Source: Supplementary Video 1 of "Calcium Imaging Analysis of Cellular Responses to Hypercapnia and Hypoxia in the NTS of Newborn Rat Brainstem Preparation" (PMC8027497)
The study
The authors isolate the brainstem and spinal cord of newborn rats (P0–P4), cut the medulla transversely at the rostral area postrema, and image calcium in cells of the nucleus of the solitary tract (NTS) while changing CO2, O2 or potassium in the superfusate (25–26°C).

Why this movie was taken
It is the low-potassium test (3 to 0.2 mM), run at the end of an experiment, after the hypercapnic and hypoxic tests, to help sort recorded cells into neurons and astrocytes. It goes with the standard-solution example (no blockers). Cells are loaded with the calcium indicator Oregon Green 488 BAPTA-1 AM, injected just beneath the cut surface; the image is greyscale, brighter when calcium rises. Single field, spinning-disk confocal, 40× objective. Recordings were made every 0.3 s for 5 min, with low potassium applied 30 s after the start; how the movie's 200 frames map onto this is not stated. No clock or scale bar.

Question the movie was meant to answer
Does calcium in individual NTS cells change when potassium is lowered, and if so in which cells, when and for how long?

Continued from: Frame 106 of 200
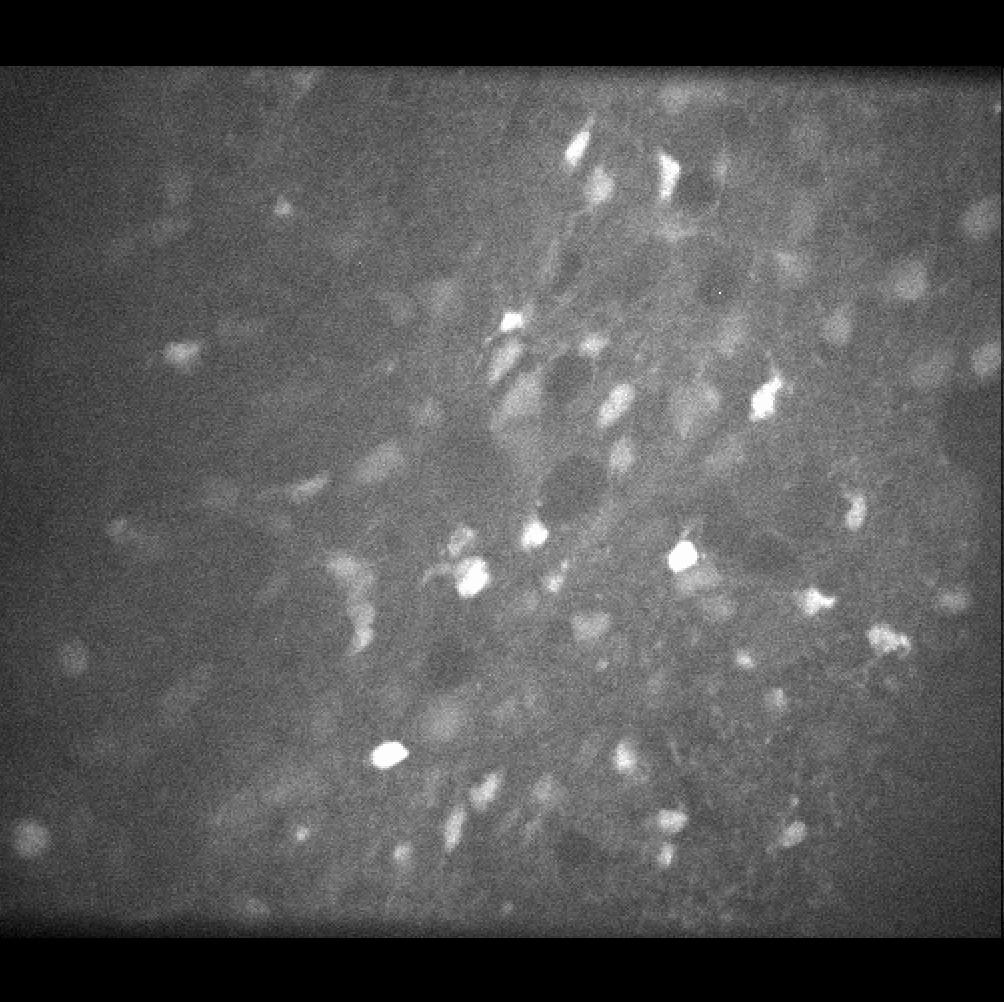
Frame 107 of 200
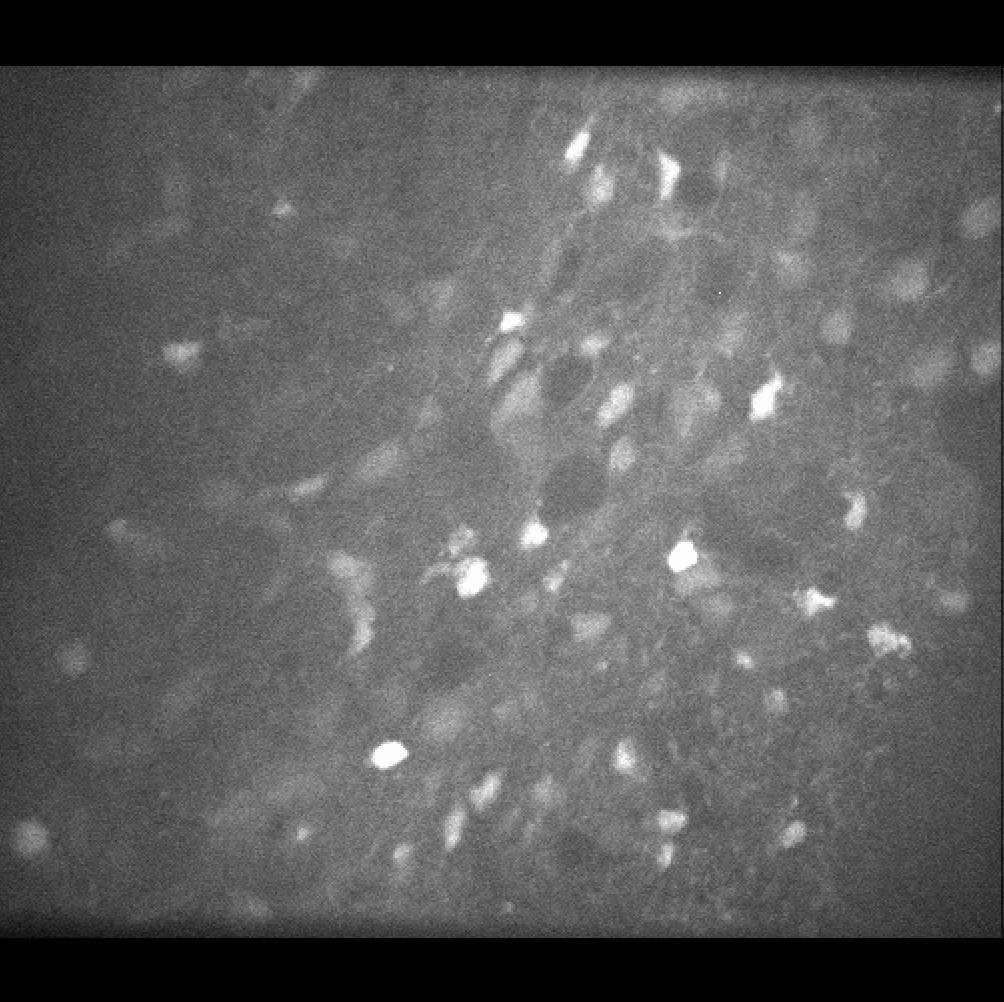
The NTS cells show no new calcium response over this single frame step, about 1.5 s if the movie spans the recording. The cell with the curved process, the repeating cell in the sparsely labelled region and the other bright compact somata keep their level relative to the tissue around them, so their raised calcium is still being sustained.

The whole field is about 5% brighter in this frame, loaded cells and unloaded dark ovals alike. Calcium would not rise in cells that hold no indicator, so this is illumination or detector flicker, not a population response. The lower, elongated cell of the touching pair stays low after its latest transient, as expected if clearance has caught up in that cell.

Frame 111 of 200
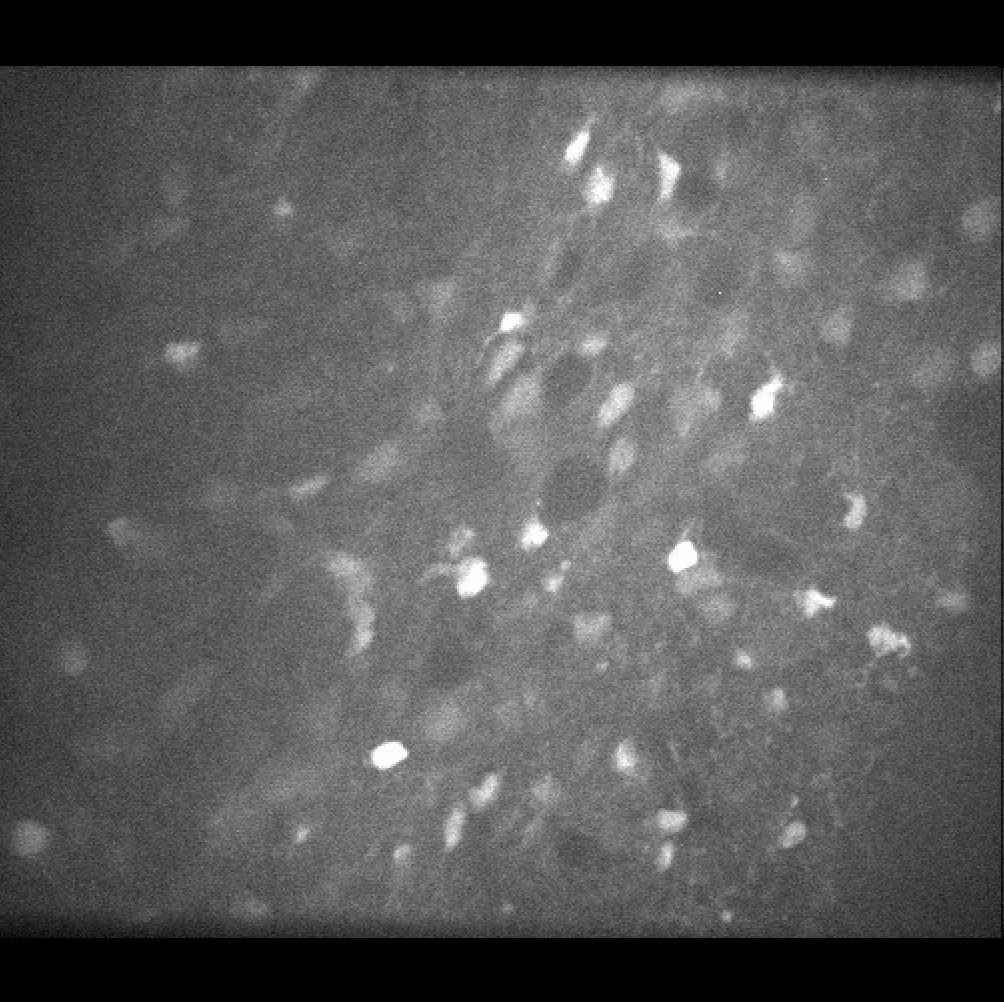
One NTS cell that was already partly raised now steps up again. The rounded soma just below the bright elongated cell at the upper edge of the cell-rich region, which took a first, smaller step near frame 68, roughly doubles its rise between frames 106 and 111, in about 6–8 s if the movie spans the recording. The cells on either side of it keep their level, which makes a real rise likely. A second step on a held plateau suggests that a further calcium source has been added, such as store release on top of steady entry, or that entry has increased as sodium accumulates.

The cell with the curved process and the other bright compact somata stay high. By contrast, the cell touching the curved-process one continues to fall, so recovery and further activation proceed side by side under the same low potassium.

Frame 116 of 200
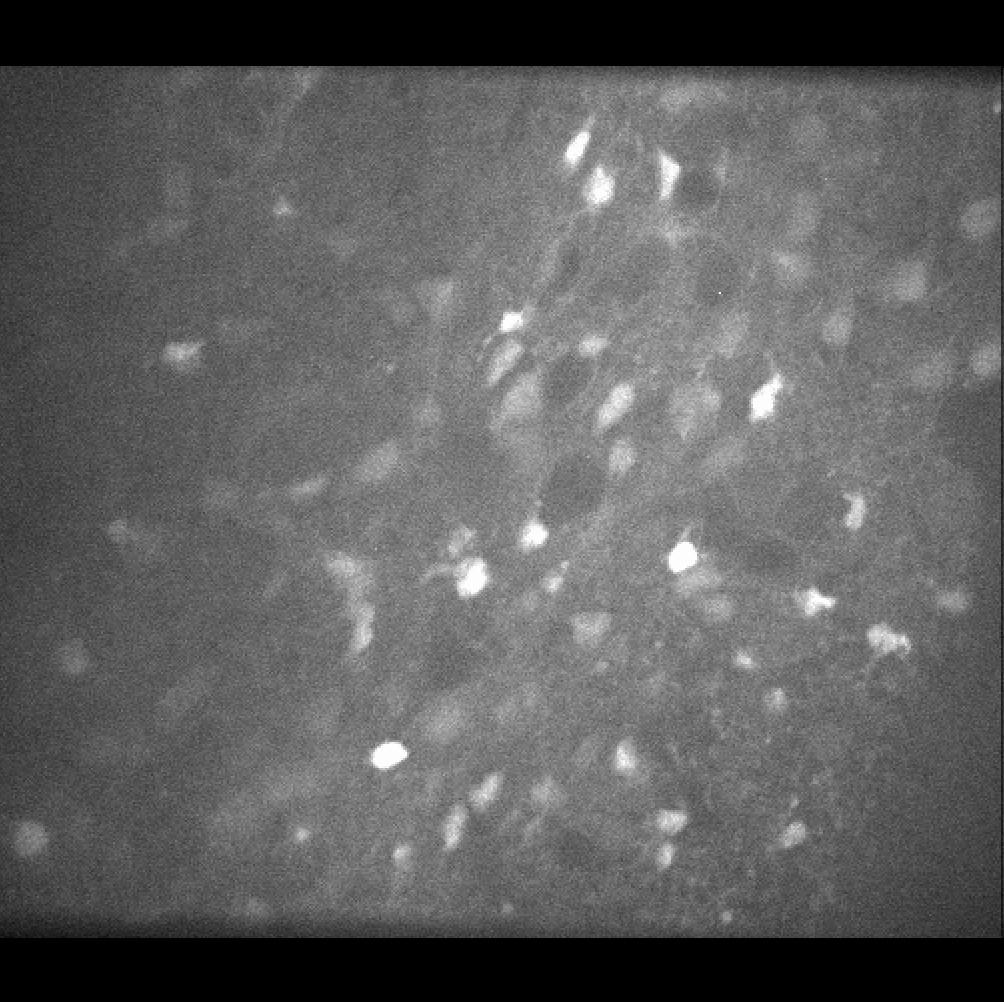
The strongest NTS responders sustain their raised calcium while some isolated ones begin a slow recovery. The rounded soma below the elongated cell at the upper edge completes its second step and stays bright through frame 116, and the cell with the curved process holds. The small first responder in the sparsely labelled region and the rounded soma at that region's edge, however, have each lost roughly a fifth to a third of their rise since about frame 103. Their fall is gradual and continues over many frames, so clearance is probably gaining on entry there. The repeating isolated cell between them has barely begun to fall.

A small cell near the lower edge, which dipped after its rise near frame 98, is rising again, as in the cells that repeated earlier. The large pale soma keeps the same level, with no clear calcium rise. If the movie spans the recording, this interval lasts about 7.5 s.

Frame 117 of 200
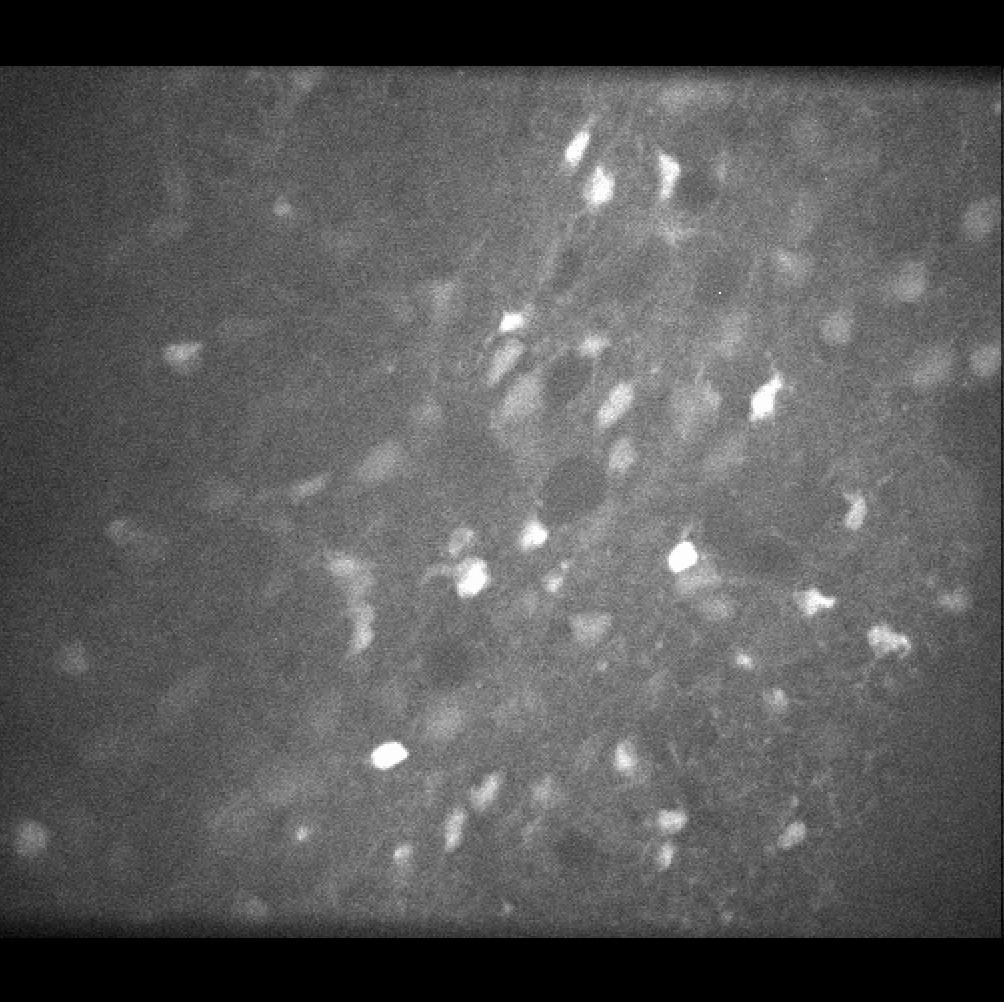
The NTS cells make no new calcium response in this single step, about 1.5 s if the movie spans the recording. Relative to the surrounding tissue, the cell with the curved process, the rounded soma below the upper elongated cell and the repeating cell in the sparsely labelled region all keep raised calcium, so the sustained phase continues.

The whole field is about 5% dimmer than in the frame before, unloaded ovals included. Fine processes such as the repeating cell's short extension and the curved process therefore look weaker without any change in their calcium. One step is also too short to show the slow recovery of the isolated cells.

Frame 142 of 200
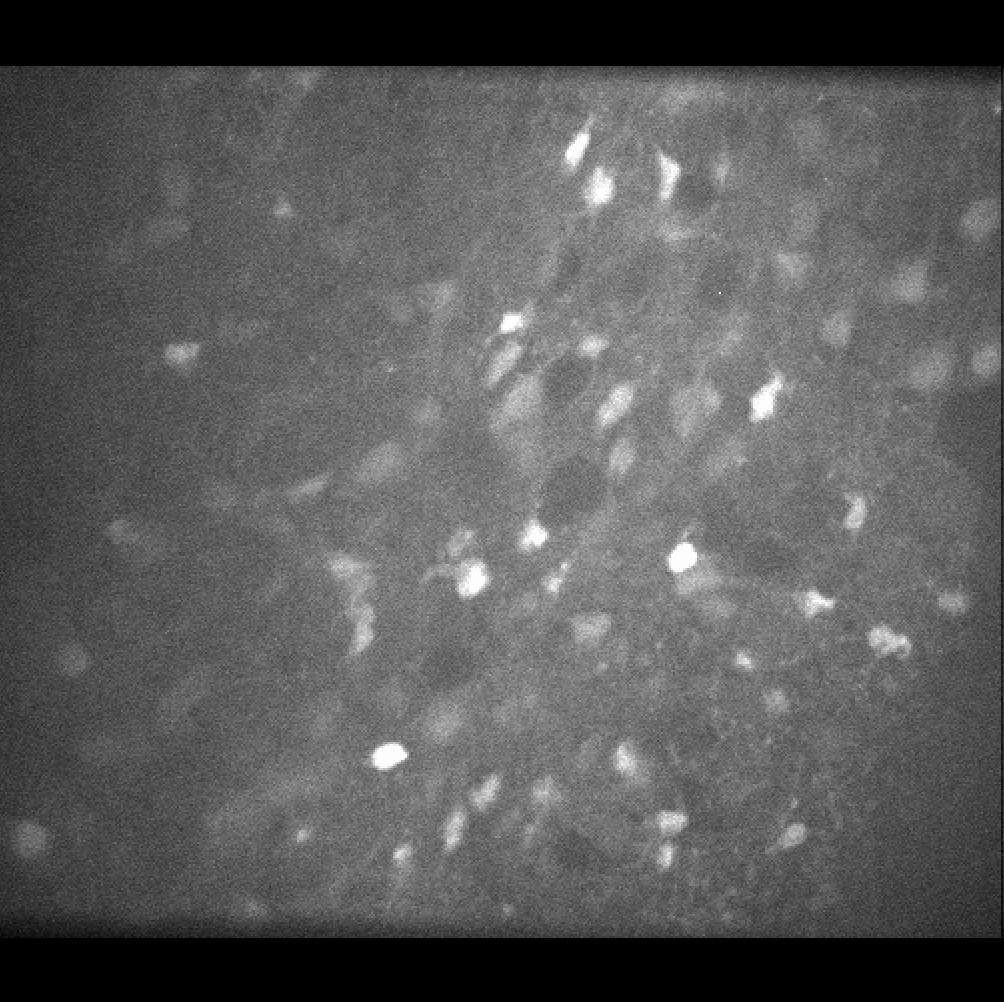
The NTS responders are separating into sustained and recovering cells. If the movie spans the recording, this interval lasts about 38 s and ends roughly three minutes after the switch. The cell with the curved process, the small soma against the large dark oval and the rounded soma below the upper elongated cell stay high, as continuing entry balanced by clearance would predict, although the curved-process cell is too close to the display ceiling to show a small fall. The short-processed cell, one of the earliest strong responders, is nearly back at its starting level. The rounded soma at the sparse edge and the first responder there keep declining.

The small cell near the lower edge climbs to a second, higher peak near frame 128 and then starts to fall. With the earlier repeats in the sparsely labelled region, this shows that calcium oscillates slowly in some cells, which points to store release or intermittent entry as well as steady influx. The movie does not show whether entry is Kir4.1-linked or follows sodium loading through a slowed pump. The larger pale somata show no abrupt rise.

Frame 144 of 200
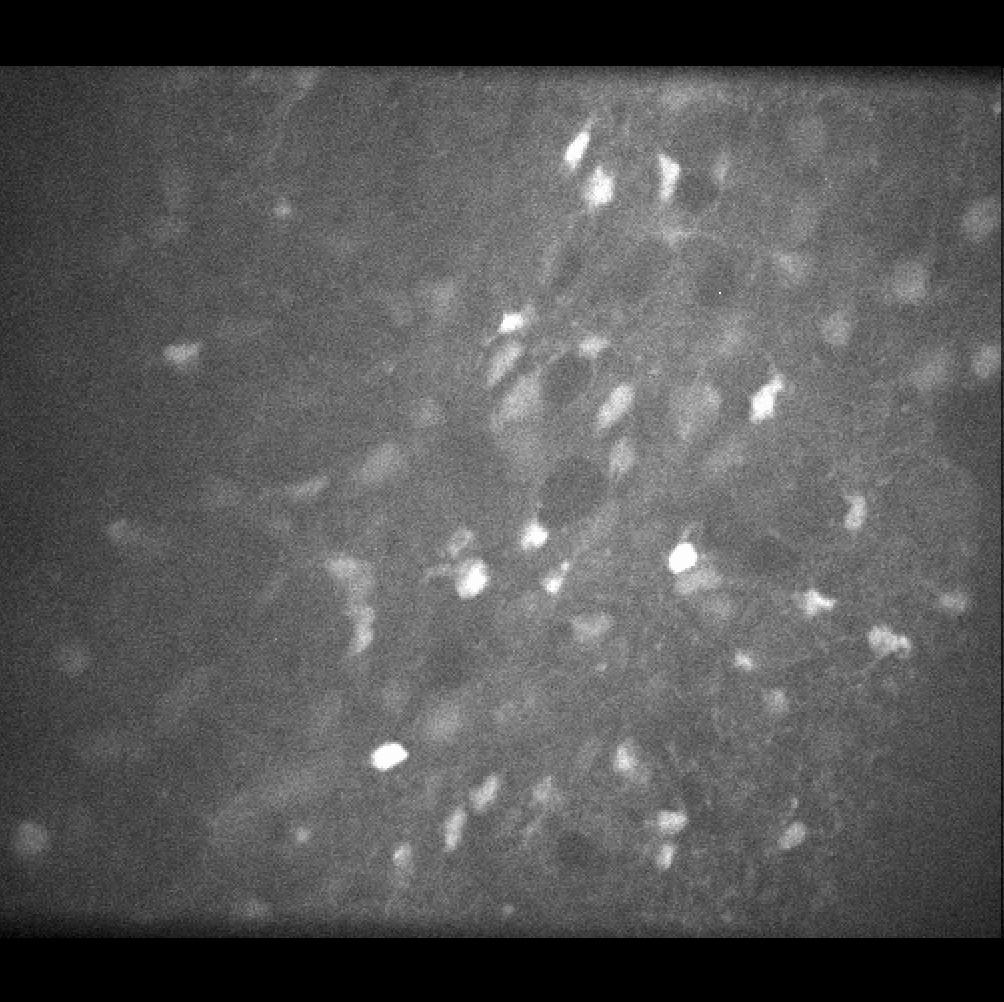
A small NTS soma with a beaded process, below the large dark oval, abruptly raises its calcium between frames 142 and 144, within about 3 s if the movie spans the recording. The soma and its bead brighten together, while the strong responder beside the oval and the curved-process cell keep their level, so a real rise is much likelier than movement. This cell had already risen slowly between about frames 40 and 90 and then held a plateau. A fast step on top suggests that store release or a new entry route has joined the earlier, slower influx. Its late timing, about three minutes after the presumed switch, again shows that cells follow individual schedules.

A small loaded cell sends fine strands along both sides of the upper dark oval. Such wrapping would suit an astrocyte enclosing a neuronal soma or a small vessel, but without a marker this is a guess. That cell flared briefly near frame 75 and shows no clear change here.

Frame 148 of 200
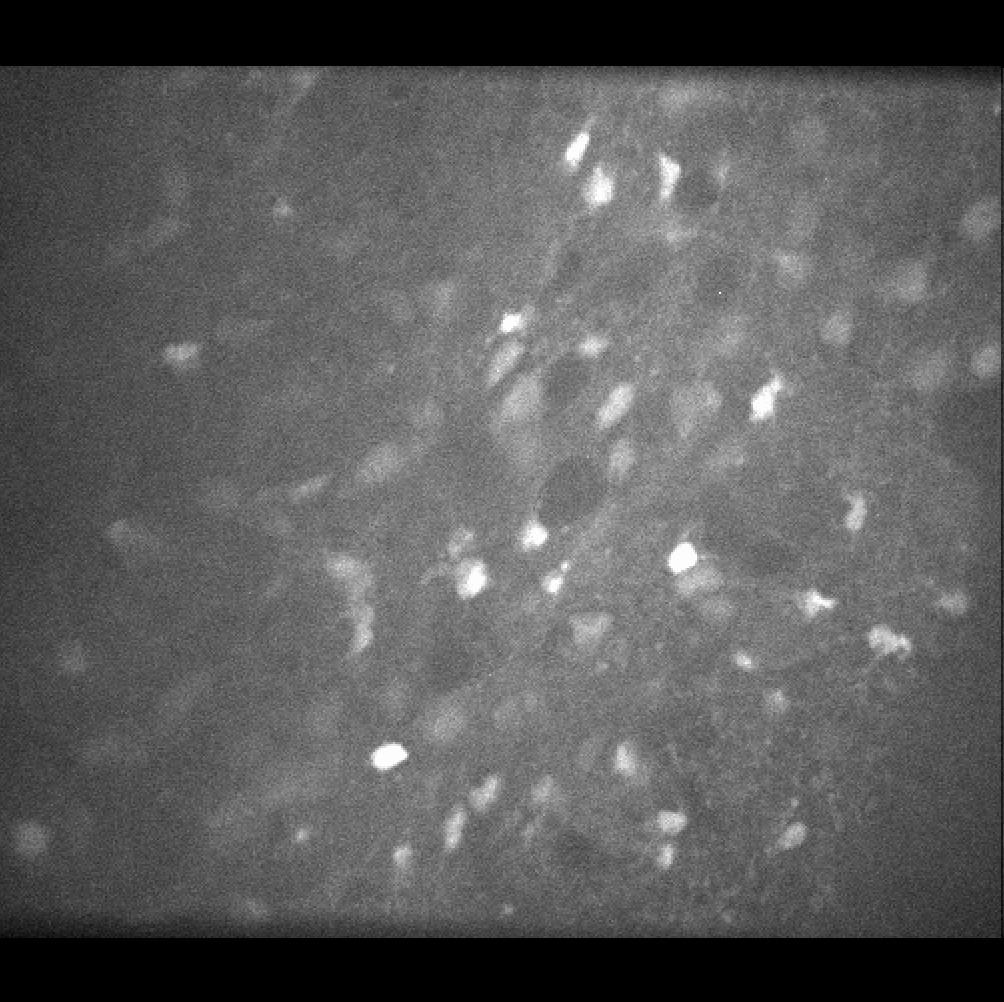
The small soma with the beaded process completes its abrupt calcium rise and holds a new plateau by about frames 146–148, over about 6 s if the movie spans the recording. The bead beside it stays bright with it, and the neighbouring somata do not change. The curved-process cell, the compact soma in the small-cell cluster and the rounded soma below the upper elongated cell hold near their level, so calcium entry and clearance probably still balance there. In the sparsely labelled region the rounded edge soma and the two isolated responders continue their slow decline.

The larger pale somata do not rise. The beaded cell's late step shows that a quiet plateau, or no response so far, does not exclude later activity. The faint strands flanking the dark oval vary no more than the overall flicker and noise of single frames, so they neither support nor weaken the guess that an astrocyte wraps that profile.

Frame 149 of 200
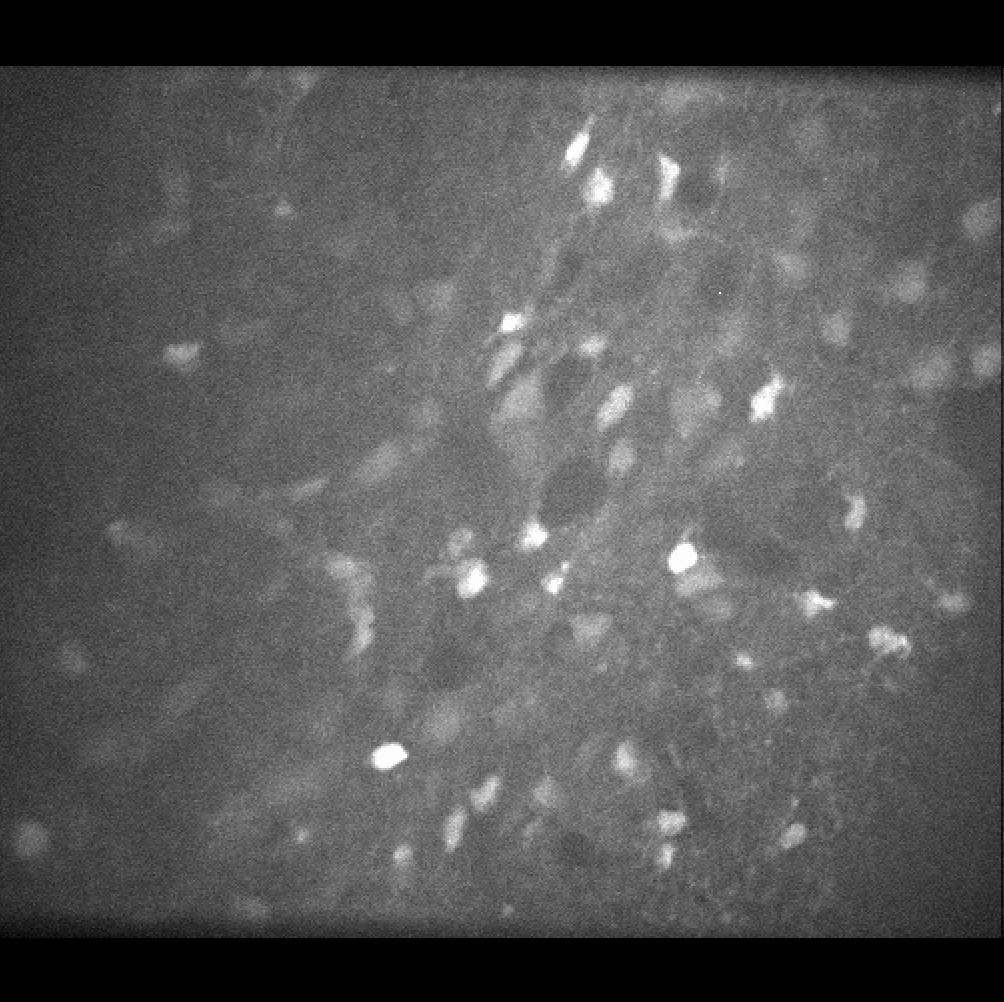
The NTS cells make no new calcium response in this single step, about 1.5 s if the movie spans the recording. Relative to the tissue around them, the curved-process cell, the beaded-process soma at its new plateau and the rounded soma below the upper elongated cell all keep their level, so the sustained phase continues. The larger pale somata do not rise.

The whole field is about 4% dimmer than in the frame before, which alters how clearly faint strands and unloaded ovals stand out without any calcium change. Whether the strand along the large dark oval belongs to an astrocyte wrapping it, or to a neuron passing by, remains open.

